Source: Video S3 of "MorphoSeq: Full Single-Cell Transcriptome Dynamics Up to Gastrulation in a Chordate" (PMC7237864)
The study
The authors combine single-cell RNA sequencing with light sheet imaging of embryos of the ascidian Phallusia mammillata, a bilaterally symmetric marine chordate, to build a digital embryo that follows every cell up to gastrulation.

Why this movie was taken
It is part of the basic 4D description of early development. Eggs from wild animals were injected with mRNA for PH-Citrine (membranes) and H2B-mCherry (nuclei), fertilized, and imaged by multi-view light sheet microscopy every 2 min. The frames are not raw fluorescence: they are 3D renderings of the segmented membrane signal, recoloured by computer after tracking cells through time. The four cells in the first frame are yellow, blue, red and green; later colours and their shades appear to mark the descendants of those cells (inferred, no key is given). Two views are shown side by side, apparently the same embryo from different sides; which side is which is not labelled. The printed clock runs from 0:00 to 2:40, read as h:min. No scale bar.

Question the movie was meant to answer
How do the number, shape, size and position of cells, and of the descendants of each starting cell, change over early development?

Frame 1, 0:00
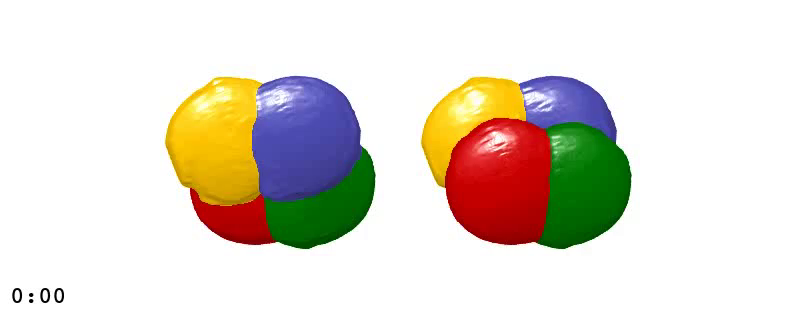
This is a *Phallusia* embryo at the four-cell stage, living on what the egg supplied. Known ascidian cleavage partitions the egg's cytoplasm without growth, so cells should become smaller as they multiply. The lineage is nearly invariant: the first division separates left from right, the second anterior from posterior, and the third normally separates animal from vegetal cells. Maternal determinants are already unevenly placed, with localized mRNAs at the posterior pole and β-catenin activity later marking vegetal nuclei. Cell contacts also matter, because the area a cell shares with a signalling neighbour helps set its induction. Tracking each founder's descendants therefore tests how division timing, orientation and inequality build a bilateral embryo.

Now the four blastomeres are similar in size, with rounded free surfaces and broad, flattened contacts, as expected when cortical tension rounds cells while adhesion holds them together. Two side-by-side pairs are stacked against each other, consistent with two roughly perpendicular divisions. No cell shows a cleavage furrow. The surfaces come from segmented membranes and nuclei are not shown, so the cell-cycle phase is unknown. Equal size alone does not reveal which pair is anterior; the first unequal posterior divisions may do so later.

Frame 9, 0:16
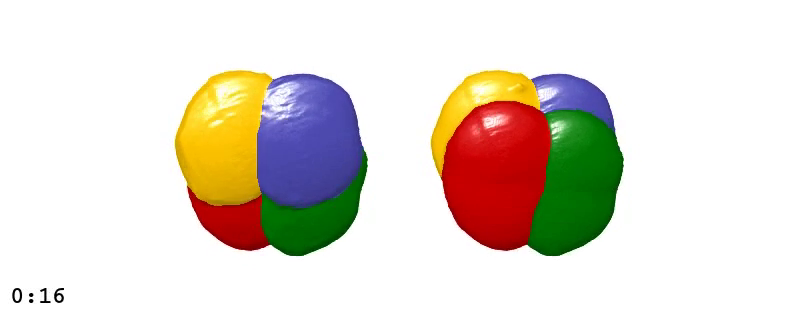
The four blastomeres appear to have spent this interval settling between divisions and are now probably starting the third cleavage. Over roughly the first ten minutes the cells pack more closely, and the notches between the two stacked pairs become shallower. This fits contacts spreading after the previous cytokinesis, as adhesion gains on cortical tension, although a slight turn of the embryo could add to it.

The cells facing us in the second view lengthen along their shared contact. By 0:16 one has a shallow waist in its free edge, nearly absent at 0:14, and its contact with its neighbour is wavy. The waist lies across the long axis, as expected if the spindle aligns with cell length and signals a RhoA-driven actomyosin ring at its midplane. The other three cells show no clear furrow, so near-synchrony is not yet shown. If the waist deepens, the plane would fit the animal–vegetal split, but no daughter has separated.

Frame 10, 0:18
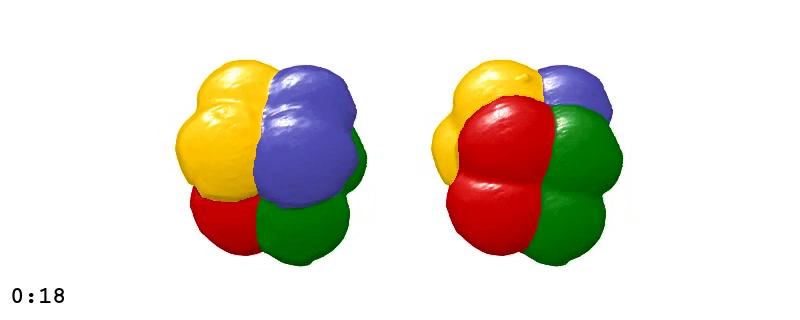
All four blastomeres are now in cytokinesis, so the third cleavage is nearly synchronous. Within two minutes the shallow waist seen earlier deepens into a distinct furrow, and its three sisters gain furrows too. One cell in the pair facing us in the first view is less deeply indented, from a slight lag or the viewing angle.

Each furrow crosses its cell's long axis near the middle, and all four lie roughly in one plane across the embryo. This strengthens the animal–vegetal reading, although the poles remain unidentified. The speed fits a contractile actomyosin ring, probably positioned by each spindle, while polar cortical tension rounds the future daughters into bulging lobes. Shared maternal cell-cycle timing probably keeps the cells together.

The paired lobes look similar in size, with no strong inequality yet. Each pair is still rendered as one cell, so abscission, or even full membrane separation, is not shown.

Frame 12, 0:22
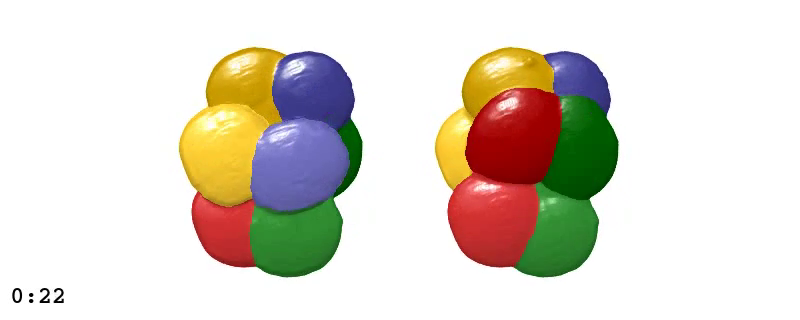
The embryo completes its third cleavage at the resolution of the membranes and reaches the eight-cell stage. By 0:20 the furrows cut deeper, and the blastomere that had seemed to lag is now clearly indented. By 0:22 all four founders are tracked as two daughters each. They cross that threshold within one two-minute step, as expected if they share a maternal cell-cycle clock. Fine cytoplasmic bridges could persist, because membrane separation does not show abscission.

The daughters form two tiers of four, one given darker shades and the other lighter. These are probably the animal and vegetal quartets, but which is which remains unknown. This split probably partitions cytoplasm that lets β-catenin act on one side only.

The daughters bulge with deep clefts between tiers, fitting high cortical tension and contacts that have not yet spread. Sister sizes remain broadly similar; modest inequality is hard to judge because neighbours hide parts of several cells.

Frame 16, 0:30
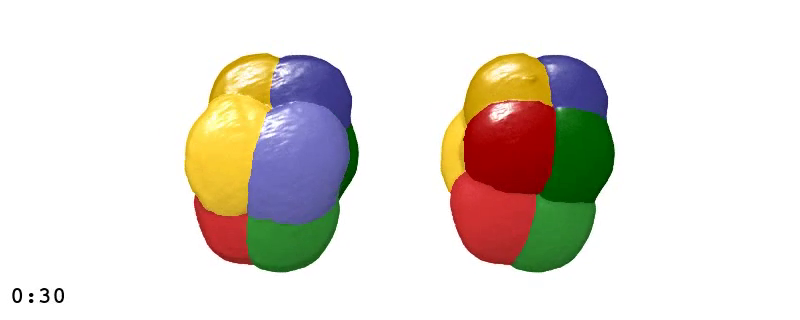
The eight blastomeres are packing together after cytokinesis without dividing again, probably as cortical tension falls on entry into interphase and cell contacts expand. At 0:24 they still bulge separately; the deep notches between sisters begin to fill by 0:26, and most of the packing follows between 0:26 and 0:30. Flatter outer surfaces and straighter, longer junctions replace the rounded lobes on both faces of the embryo, so rotation alone is an unlikely explanation.

The paler daughter of the blue founder lengthens along its yellow-derived neighbour and exposes more surface. With no growth expected, this probably reflects reshaping, plus a slight tilt. Wider contacts would give future signals more area to act through.

The tiers are staggered: two sister-tier pairs protrude at opposite ends while the other two sit between them. Known ascidian eight-cell embryos place a4.2 and B4.1 at the ends, so yellow/blue versus red/green probably separates anterior from posterior, polarity unresolved.

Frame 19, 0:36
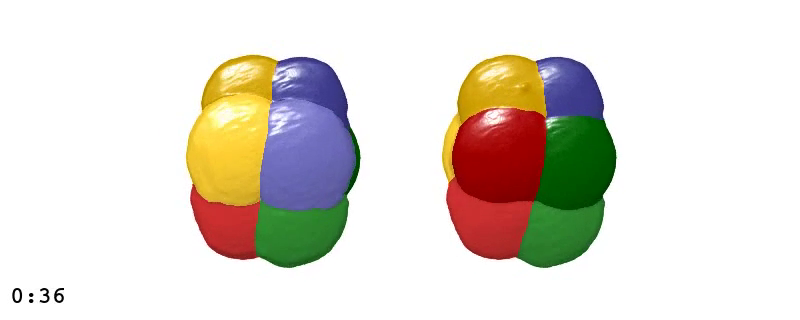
The embryo rests at eight cells, packed and between divisions, while it turns slowly about its long axis. Its outline stays about as smooth as it was at 0:30, so packing has levelled off without any clear general rounding. On one face the blue-derived cells lose ground (about 45% to 39% of the visible area) while the yellow- and red-derived cells gain; on the opposite face the green-derived cells gain as the red-derived ones lose. Such complementary changes are what a turn of the whole embryo would give, so the paler blue cell's apparent shortening does not show that its earlier elongation reversed.

The green founder's darker daughter does come to overhang its paler sister along a curved border that was nearly straight at 0:30. Rising cortical tension before mitosis could make it bulge, but the turn could also expose it differently, and without visible nuclei the cell-cycle phase is unknown.

No cell shows a furrow, so division orientation and any posterior inequality remain unresolved. The partners across the probable left–right boundary stay side by side and broadly matched, preserving the bilateral layout.

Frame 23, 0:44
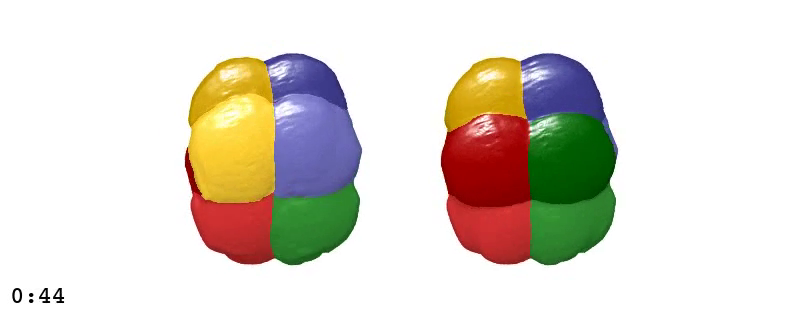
The embryo is still at eight cells, but it is beginning to show posterior asymmetry. The paler green cell develops a small notch in its outer margin near the free end, clear by 0:40 and persisting. By 0:44 its paler red partner has a matching notch, leaving a small lobe on each side of the midline. Recurrence in mirror-image cells makes a segmentation flaw less likely.

In *Phallusia*, only the posterior vegetal B4.1 pair divides clearly off-centre at this cleavage (PMC5319837), because the cortical centrosome-attracting body pulls one spindle pole toward the posterior. The notches could be early off-centre furrows, or borders of cortical bulges at that site. Either makes this pair the likely B4.1, with the paler tier vegetal and the yellow/blue end anterior; separate daughters would test this.

Meanwhile the whole embryo keeps turning about its long axis, so the altered exposure of its side cells says little about mitotic rounding.

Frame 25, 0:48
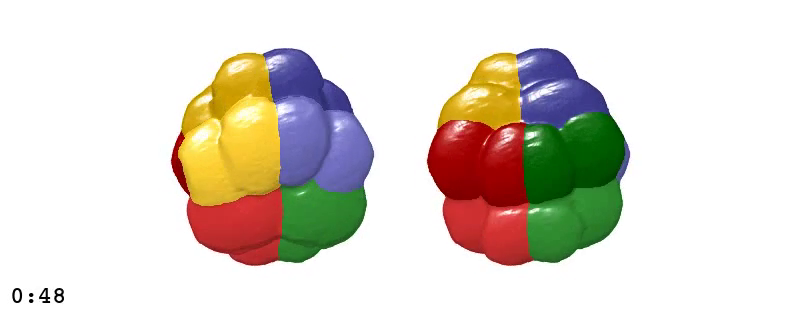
The embryo enters its fourth cleavage, heading for 16 cells. By 0:46 six of the eight blastomeres are furrowed, including both paler red and green cells. The darker red and green pair is still smooth, then cut deeply by 0:48, so its lag is about two minutes or less and the same on both sides. The roughly 30 minutes between furrowing rounds fits a shared maternal clock with small lineage differences.

The furrow of each paler red and green cell pinches off a smaller lobe beside the midline at the posterior end. This strongly supports B4.1, whose spindle is known to be drawn toward the centrosome-attracting body. Since the notch preceded the other furrows by about six minutes, it was probably a cortical bulge at that site first.

The paler yellow and blue cells, probably A4.1, divide into medial and lateral lobes, as do the darker red and green cells, probably b4.2. Orientations mirror across the midline. Sisters share a shade, so full separation remains uncertain.

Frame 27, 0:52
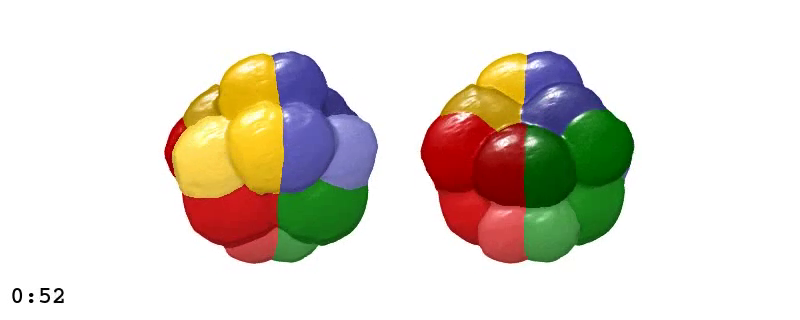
The embryo completes its fourth cleavage at the resolution of the tracked membranes and reaches 16 cells. By 0:50 all eight mother cells have resolved into separately tracked daughters within one two-minute step, 28 minutes after the eight-cell stage was reached. The probable b4.2 pair, last to furrow, has caught up, which fits a shared maternal clock with only small lineage offsets.

The probable B4.1 cells have each made a large daughter (B5.1) and a smaller one beside the posterior midline (B5.2), matched left and right. This answers the test set at 0:44 and makes the posterior–vegetal assignment firm, though B5.2 is partly hidden. In other ascidian work, B5.2 inherits the centrosome-attracting body and its *pem* mRNAs, and stays transcriptionally quiet as the germline precursor.

The medial b4.2 daughters round into a dome across the midline, with deep clefts against their lateral sisters, probably under high cortical tension left from cytokinesis. Little changes by 0:52.

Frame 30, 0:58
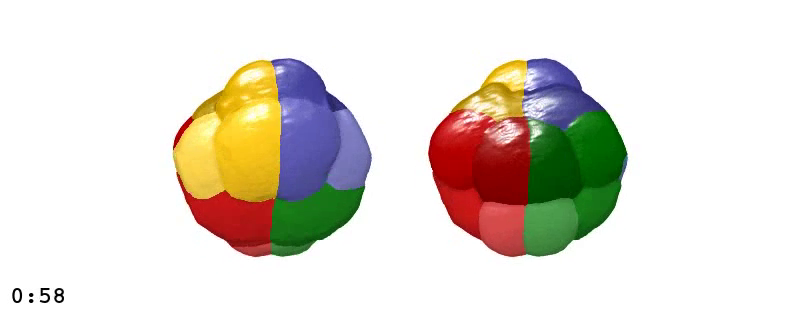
The 16-cell embryo is compacting after its fourth cleavage, as it did at eight cells. All 16 blastomeres probably persist, since no visible cell shows a furrow. The medial b4.2 daughters flatten from a dome, and the clefts around them become shallower. The outer contour smooths, more clearly by 0:56 than at 0:54, and the embryo's projected area shrinks by about 12% from 0:52 to 0:58 as the protruding lobes draw in. This fits cortical tension falling after cytokinesis while adhesion widens contacts. By 0:58 the B5.2 pair also bulges less sideways and meets the b4.2 daughters along a straighter border.

The medial A4.1 daughters, probably A5.1, expose a longer surface along the midline on both sides. With no growth expected, this is probably spreading, although a slight tilt may explain why B5.2 is less visible from the vegetal side.

In other ascidian work, vegetal cells begin expressing FGF9/16/20 around this stage, and the contact area of animal cells with them biases later neural induction. Packing may therefore prepare that signalling geometry, but the key contacts are internal and unseen here.

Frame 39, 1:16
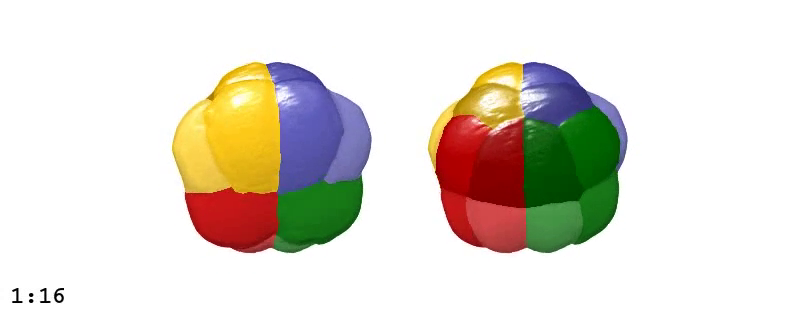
The embryo stays at 16 cells but moves from compaction to renewed rounding, apparently led by its vegetal half. Until about 1:04 the contacts keep spreading and the outline becomes nearly smooth. By 1:08 the lateral A4.1 daughters, probably A5.2, bulge on both sides, leaving notches against the posterior cells and showing past the animal cells in the other view. A tilt may exaggerate this, but turning about the long axis would not expose both sides together. By 1:16 the A5.1 cells are domed again, with deeper clefts beside them.

This probably reflects rising cortical tension as vegetal cells approach mitosis, although nuclei are not shown. In other ascidian work, vegetal cells divide before animal ones at this stage, and their rounding reshapes animal neighbours, influencing spindle orientation. Consistently, the medial b4.2 daughters stay flatter and fan out toward B5.2. No furrow is visible 26 minutes after the 16-cell stage began; vegetal-first furrowing would test this reading.

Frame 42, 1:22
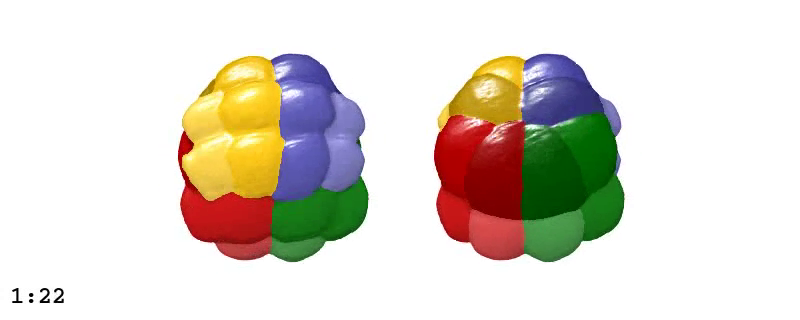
The embryo begins its fifth cleavage in the vegetal half, confirming the vegetal-first prediction made at 1:16. The A-line cells stay unfurrowed at 1:18, show shallow waists by 1:20 and are cut deeply by 1:22, in both the medial (probable A5.1) and lateral (probable A5.2) cells on each side. These furrows run across the midline axis, splitting each long cell into anterior and posterior lobes, as expected if spindles follow cell length. The green-side B5.1 cell is also starting to crease, whereas its red partner is still smooth.

In other ascidian work, this division separates endoderm precursors from anterior notochord–neural precursors, through β-catenin activity kept in one sister and lost in the other. Here only the geometry is visible, and each sister pair still shares a shade.

The visible animal cells and B5.2 show no furrow. The medial b4.2 daughters widen and dome, probably because vegetal changes reshape them or they are beginning to round themselves. The cell-cycle clock has thus become regional, about 34 minutes after the last round. In *Phallusia*, a β-catenin-dependent gene programme in vegetal cells is known to create this asynchrony from the 16-cell stage (PMC5319837), though its activity is not imaged here.

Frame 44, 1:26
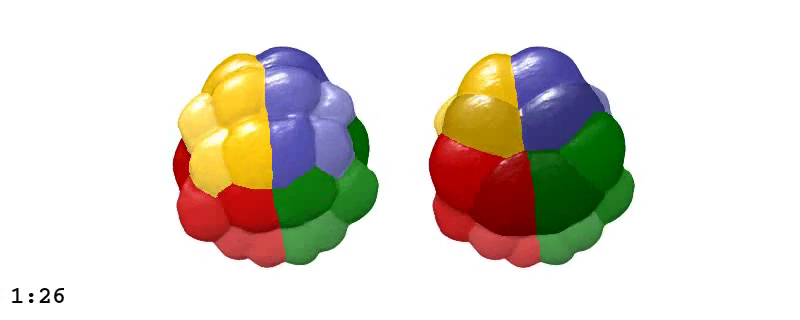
The fifth cleavage spreads through the vegetal half from anterior to posterior, probably bringing the embryo to a transient 24-cell stage. Both B5.1 cells, only possibly creased at 1:22, are clearly waisted by 1:24 and tracked as separate medial and lateral daughters by 1:26. Each B5.2 is smooth at 1:24 and two-lobed by 1:26, with the lobe nearest the posterior midline looking smaller, at least on the red side. Furrowing thus reaches A-line, then B5.1, then B5.2 in about six minutes, matched left and right.

In other ascidian work, B5.1 separates endoderm precursor B6.1 from mesoderm precursor B6.2, while B5.2 makes a smaller germline cell, B6.3, with its spindle again drawn to the centrosome-attracting body. The small midline lobes fit B6.3.

The visible animal cells stay undivided, and their borders flatten rather than cleft further. This makes early mitotic rounding a less likely reason for the doming at 1:22 and favours passive reshaping by vegetal neighbours.

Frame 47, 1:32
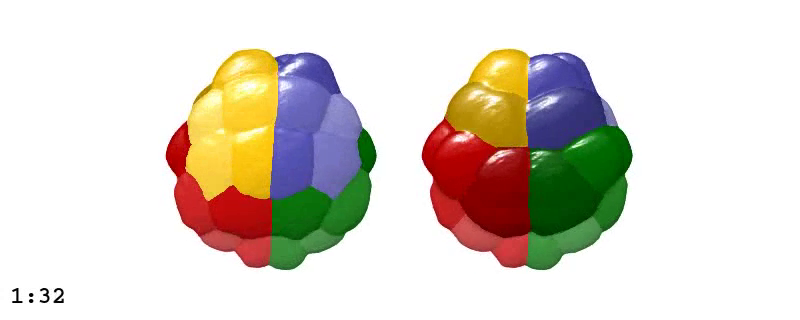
The embryo's vegetal half settles after division while its animal half begins to cleave, extending the vegetal-first order of the fifth division. From 1:26 to 1:30 the A-line and B5.1 daughters lose their domes and the clefts between them fill, mostly in the first four minutes, as expected if cortical tension falls and contacts spread. The lateral A-line daughters also broaden and wedge between their B-line neighbours. B5.2 daughters are now distinguishable: the midline cells (probable B6.3) stay rounded, while their sisters flatten. The midline cells expose plenty of surface, so my suggestion at 1:26 that they were smaller remains unproven.

Animal cells look smooth until 1:30. By 1:32 one anterior blue-derived cell has a notch in its outer margin, and the lateral b4.2 daughter on the red side is clearly cleft, while its green partner shows no visible furrow and the medial b4.2 pair is still smooth. These are probably early furrows, about 12 minutes behind the first A-line waists, though no animal daughters have separated. Neither side of the embryo leads consistently. If the furrows spread and deepen together, the embryo should reach 32 cells.

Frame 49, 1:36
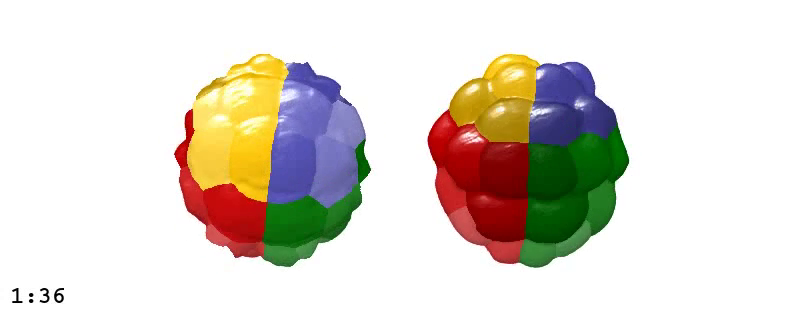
The animal half completes the fifth cleavage that had just begun, bringing the embryo to what is probably 32 cells, as predicted at 1:32. The shallow creases become two-lobed cells throughout the visible animal half by 1:34. By 1:36 the clefts are deeper and sister borders clear, with about eight animal cells visible on each side. The animal cells therefore share a nearly synchronous clock of their own, about 12 minutes behind the A-line.

Division planes differ by position but mirror across the midline: the medial b-line cells split into anterior and posterior daughters, whereas the a-line cells nearest them and the lateral b-line cells split more side to side. Each spindle probably follows its cell's long axis, previously shaped by its neighbours.

In other ascidian work, a6.5 and b6.5, with broad vegetal contacts, respond most to FGF9/16/20 at this stage; those contacts are hidden here. The vegetal outline turns jagged abruptly in one view only, so this is probably a rendering fault, not reshaping.

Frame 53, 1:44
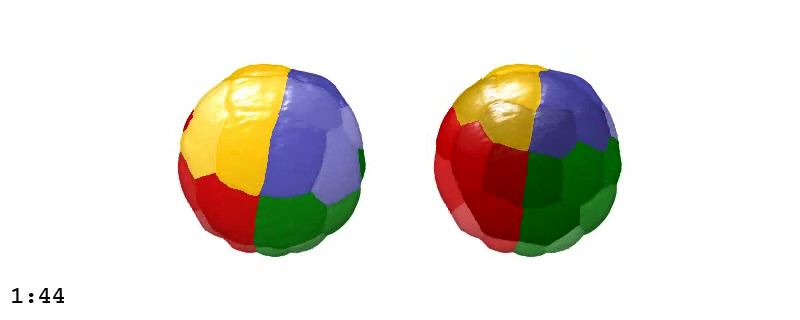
The embryo settles at what is probably 32 cells, compacting its animal half as it did after earlier divisions. Animal domes sink and clefts fill mostly by 1:40. By 1:44 the cells form a nearly smooth sheet of polygons with straight junctions, consistent with cortical tension falling on entry into interphase while adhesion widens contacts. The vegetal cells had relaxed earlier, so both halves are now flat together despite their offset clocks.

One anterior yellow-derived cell still domes out from the embryo's margin at 1:40, then flattens by 1:44, a few minutes after its blue-derived counterparts. This probably reflects a small left–right timing difference, although a slight turn could exaggerate it. The posterior midline cells, probable B6.3, still protrude modestly. The jagged outline is gone by 1:38, supporting a rendering fault.

No furrow appears. In other ascidian work, contact area with FGF-producing vegetal cells helps select neural precursors at this stage; this compaction probably sets that geometry, but the contacts and signalling are unseen.

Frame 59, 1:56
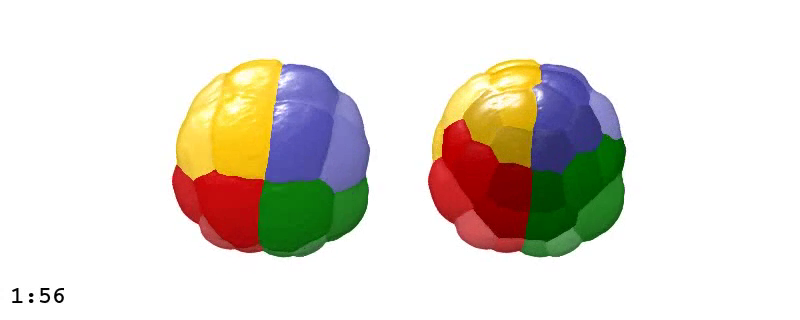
The embryo remains at about 32 cells, but its vegetal half leaves the compact state and rounds, repeating the vegetal-first pattern that preceded the fifth cleavage. The outline is smoothest around 1:46–1:48. From about 1:50, and most clearly by 1:56, the A-line cells dome and the lateral posterior cells bulge on both sides, leaving notches at their borders. The animal cells still form a flat sheet of straight-edged polygons. The embryo also turns and tilts, changing which cells show, but this would not by itself dome one half and leave the other flat.

Rising cortical tension before mitosis probably drives this. No furrow is visible about 35 minutes after the first A-line waists, already longer than the previous interval, so this cycle appears slightly lengthened. In other ascidian work, FGF signalling before this division helps A6.2 and A6.4 each separate a notochord precursor from a neural one. Vegetal furrows ahead of animal ones would test the reading.

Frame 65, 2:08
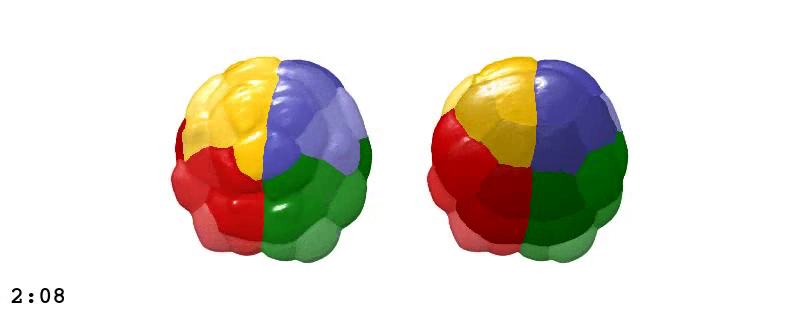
The vegetal half divides again ahead of the animal half, confirming the test set at 1:56. Furrowing passes from its margin inward: the lateral A-line cells and at least one lateral B-line cell, probably mesoderm precursor B6.2, are lobed by 2:00. The large medial cells, probably endoderm precursors A6.1 and B6.1, show waists or furrows mainly from 2:02 to 2:06. B6.1 furrows at 2:04 on the green side and 2:06 on the red, a small left–right lag. This cycle lasted about 40 minutes, against about 34 before.

The order runs from lateral to medial and need not follow fate alone: the early lateral A-line group probably includes A6.3, which in *Phallusia* separates endoderm from mesoderm at this division (PMC5319837), as well as notochord–neural A6.4. The cause of the lag in the medial endoderm precursors is unseen. By 2:08 many domes have sunk, fitting a return to interphase. The visible animal cells form a smooth, uncleaved cap, so the embryo is probably near the known transient 44-cell stage. The cap looks broader, perhaps stretched over rounded vegetal neighbours, though tilt contributes. Neither the probable B6.3 midline cells nor their paler sisters show a clear furrow.

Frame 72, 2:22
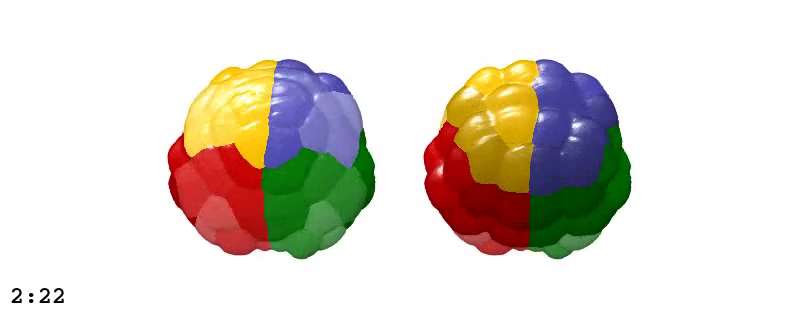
The animal half enters its sixth cleavage while the vegetal half returns to a compact interphase-like state, so the embryo is heading from about 44 towards 64 cells. Animal cells stay smooth until about 2:16. The lateral b-line cells are lobed on both sides by 2:18, the blue-derived a-line cells mostly by 2:20, and their medial yellow-derived counterparts only by 2:22, splitting mainly side to side. The animal half now trails by about 18 minutes, up from 12: both animal cycles last about 46 minutes, against 34 and then 40 for A-line cells, so the offset accumulates.

The B5.2 descendants divide last in the vegetal half. The palest pair, probably B6.4, creases at 2:10 on the red side and 2:12 on the green. The midline pair, probably B6.3, is still whole at 2:18; by 2:20–2:22 each cell has pinched off a tiny daughter beside the midline and a much larger one outside it, about 54 minutes after B5.2 divided. In other ascidian work the centrosome-attracting body makes B6.3 divide unequally (PMC5319837) and the germline continues in B7.6 (PMC5927453), so the tiny cells are probably B7.6. The other vegetal cells flatten into polygons by 2:16–2:22, routine compaction with no inward movement to suggest gastrulation.

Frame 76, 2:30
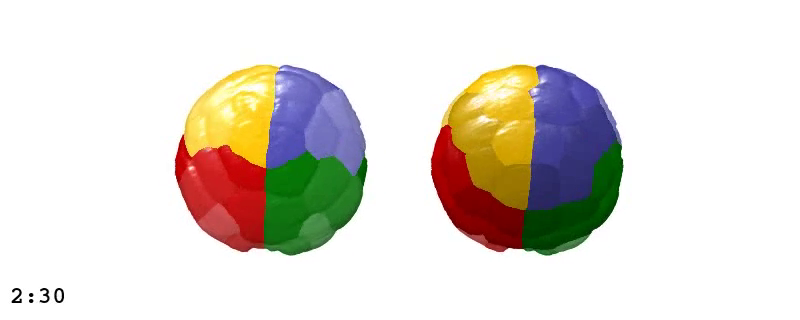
The embryo finishes its animal-half sixth cleavage and compacts, so it is probably at the known 64-cell stage. At 2:24 new animal sisters still bulge, with clefts and shaded borders separating them; most of this relief is gone by 2:28, and little changes by 2:30. The outline loses its lobes and draws in slightly, as expected if cortical tension falls after mitosis while contacts spread. The midline contact, crooked at 2:26, also straightens.

The blue-derived a-line cells are nearly flat by 2:26, whereas their yellow-derived counterparts stay domed until about 2:28. That fits the small left–right lag seen in furrowing, though stronger highlights on the yellow side may exaggerate it.

The vegetal cells remain flat polygons without furrows or a central dip. In other ascidian work, gastrulation begins near the 112-cell stage, when endoderm cells constrict apically; nothing here shows that yet. Small bulges persist at the posterior tip, probably B5.2 descendants.

